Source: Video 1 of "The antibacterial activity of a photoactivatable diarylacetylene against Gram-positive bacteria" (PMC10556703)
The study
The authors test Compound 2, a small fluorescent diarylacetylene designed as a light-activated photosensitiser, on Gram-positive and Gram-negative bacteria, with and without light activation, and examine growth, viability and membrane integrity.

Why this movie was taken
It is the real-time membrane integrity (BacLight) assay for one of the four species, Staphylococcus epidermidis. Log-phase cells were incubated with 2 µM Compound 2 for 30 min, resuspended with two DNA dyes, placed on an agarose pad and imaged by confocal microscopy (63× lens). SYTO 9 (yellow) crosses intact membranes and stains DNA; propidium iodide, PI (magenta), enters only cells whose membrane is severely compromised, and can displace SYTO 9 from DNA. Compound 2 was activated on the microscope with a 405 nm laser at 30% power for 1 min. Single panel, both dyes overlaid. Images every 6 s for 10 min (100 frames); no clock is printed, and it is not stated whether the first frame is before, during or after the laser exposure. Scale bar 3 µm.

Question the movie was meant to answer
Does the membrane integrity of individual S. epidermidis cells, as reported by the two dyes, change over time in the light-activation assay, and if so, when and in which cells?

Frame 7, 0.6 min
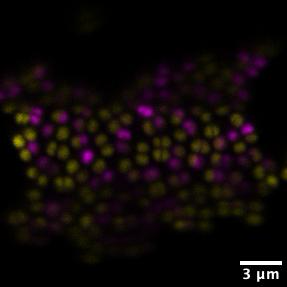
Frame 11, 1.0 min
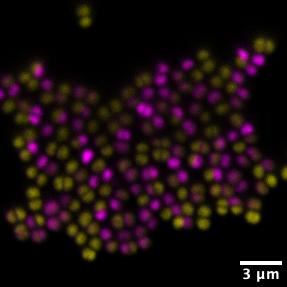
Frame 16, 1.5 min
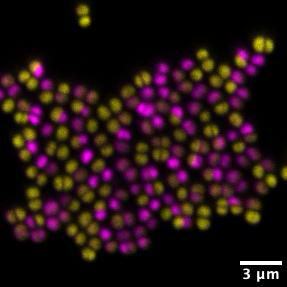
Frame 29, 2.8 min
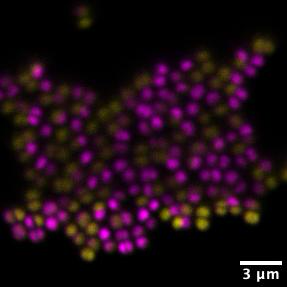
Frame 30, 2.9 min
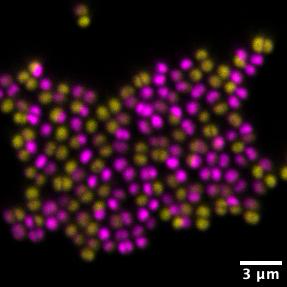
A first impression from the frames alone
A strongly PI-stained coccus appears to lose most of its PI signal during the burst and never regains it. Seen: this cell is among the brightest PI-stained cocci at 0.0-0.5 min. From about 0.8 min its site holds only a dim PI-stained cell, and it stays dim to 10.0 min although focus returns and its left neighbour is bright again. SYTO 9 does not replace the PI, so this is not resealing with dye exchange. Inference: an already permeable cell may have lost or degraded its DNA, so PI brightness could fall after death. Alternatives are a sideways or vertical shift of the cell (another PI-rich cell appears just below it in this interval) or local photobleaching.

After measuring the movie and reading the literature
A few dead-stained bacteria dim after the burst
One already dye-permeable Staphylococcus cell loses more than half of its propidium iodide brightness during the abrupt whole-field darkening and stays dim without moving sideways; 4 of 31 such cells keep a loss of this kind, but the movie cannot say whether DNA loss, dye bleaching or a small vertical shift is the cause.

What cannot be tested comes first. This file has no z-stack, cell outline, DNA label, laser record or light-only control, so the cause of the dimming is open.

Propidium iodide (PI) marks cells whose membrane has failed, and its signal is expected to rise and then stay. The first reader saw one bright PI-stained coccus go dim and stay dim. The pixels confirm it. The cell holds about 195 units for six frames, drops with the whole field in frame 7, reaches only 73 by frame 9 and sits near 80-90 afterwards. Its left neighbour recovers. Clipping before the event means the true loss is larger. SYTO 9 does not replace the PI.

The cell stays in place relative to its neighbour within about a pixel. The PI-rich spot just below had SYTO 9 before and is a separate spot by frame 8. Two of four dimmed cells gained such a new bright neighbour, against 6 of 27 others, so a swap within frame 7 is unlikely but not excluded.

It is not unique. Of 31 cells stained beforehand, four stay at or below 0.62 of their starting signal in all three later windows; a stricter 0.60 cut in the two later windows leaves two. My first count of 39 wrongly included the scale bar. In a control from frames 30-35, none of 62 bright PI cells falls to 0.62 in any later window, although the lowest reaches 0.69 by the end. The loss therefore belongs to the event.

Was it the cell or the focus? At frames 14-18 large falls are commoner in pre-stained cells (6 of 31) than in SYTO 9-only cells (2 of 70). By frames 29-35 the difference has gone (4 of 31 against 8 of 56). SYTO 9 bleaching may account for this, but the test no longer supports a PI-specific effect. The unchanged spot shape and the lack of recovery during later focus changes favour a real loss of bound PI; uneven darkening and dimmed neighbours favour a vertical shift. I put these near 0.5 and 0.4. DNA loss is only one form of the first.

The paper describes the movie only as PI displacing SYTO 9, and its still shows the cell before the burst. Its ethanol controls in three other species show bulk PI declining slowly. The nearest opened paper, PMC5007472, already shows permeable bacteria losing PI, with DNA evidence. What remains new is only the setting: a fall timed to an event in a light assay, in four cells of one movie.

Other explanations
1. Vertical shift of the cell or a changed focal plane. For: frame 7 darkens the field unevenly, focus wanders, and SYTO 9-only cells show comparable falls at frames 29-35 (8 of 56 at or below 0.60). Against: T/L does not recover in any later focus excursion; L recovers. About 0.4, close to the best explanation.
2. Lateral move into the PI-rich spot N (174,209). For: 2 of 4 losers, T and (152,222), gained a new PI-bright neighbour within 15 px, against 6 of 27 others. Against: both new sites had SYTO 9 before (45 and 88), all four losers keep their places within about 1 px of the field drift, T and N are both visible by frame 8, and N fills gradually (43, 89, 130, 175 at frames 8, 11, 16, 60). About 0.05; a swap of two cells within frame 7 is not excluded.
3. Uniform laser bleaching. Against: median of 31 cells 0.87 at frames 29-35. It may explain part of the general fall. Cell-specific bleaching without refilling is inside the best explanation.
4. Resealing with dye exchange. Against: SYTO 9 does not rise at the event. Under 0.03.
5. Clipping or display scaling. Clipping hides part of the loss; neighbours in the same frames recover. Under 0.03.

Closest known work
PMC5007472 (opened by passages): nearest. Single-cell PI time-lapse; lysed ghost cells rapidly lost PI through DNA loss, some PI-positive cells fell faster than measured bleaching with DAPI support, other dead cells held plateaus. Same: a PI-positive bacterium falls while others hold. Differs: antibiotics and perfusion, no photosensitiser or light pulse, and DNA evidence absent here. Left as new: at most the setting, a fall timed to a light-assay event in 4 of 31 S. epidermidis cells in one movie, cause unknown.
PMC13628624 (opened by passages): single-cell PI during photodynamic treatment of E. coli and S. aureus on agarose pads, fitted with sigmoids to a plateau; no falls in the passages read.
PMC4337318 (opened by passages): SYTO 9 bleaching and displacement by PI in S. aureus; not single-cell PI loss.
PMC6482146 (not opened, search opening only): PI staining misleads in adherent S. epidermidis; a different effect.

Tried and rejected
The first count (4 of 39; control n=69) included scale-bar peaks and is withdrawn; checks replace it. A check and a check population medians are affected by the same peaks and are not used. Gaussian width fits were unstable because of saturation, so radial profiles were used. The a check trace of (152,222) jumps at about frame 78 because the tracker slid to a neighbour; fixed drift-corrected positions show it stays dim. Crop registration overshot the pre-burst shift by about 2 px because cells changed colour; tracks were used for position. No duplicated frames; the largest jump is frame 6 to 7. Searches on PI bleaching, photosensitiser DNA damage and DNA loss gave nothing closer.

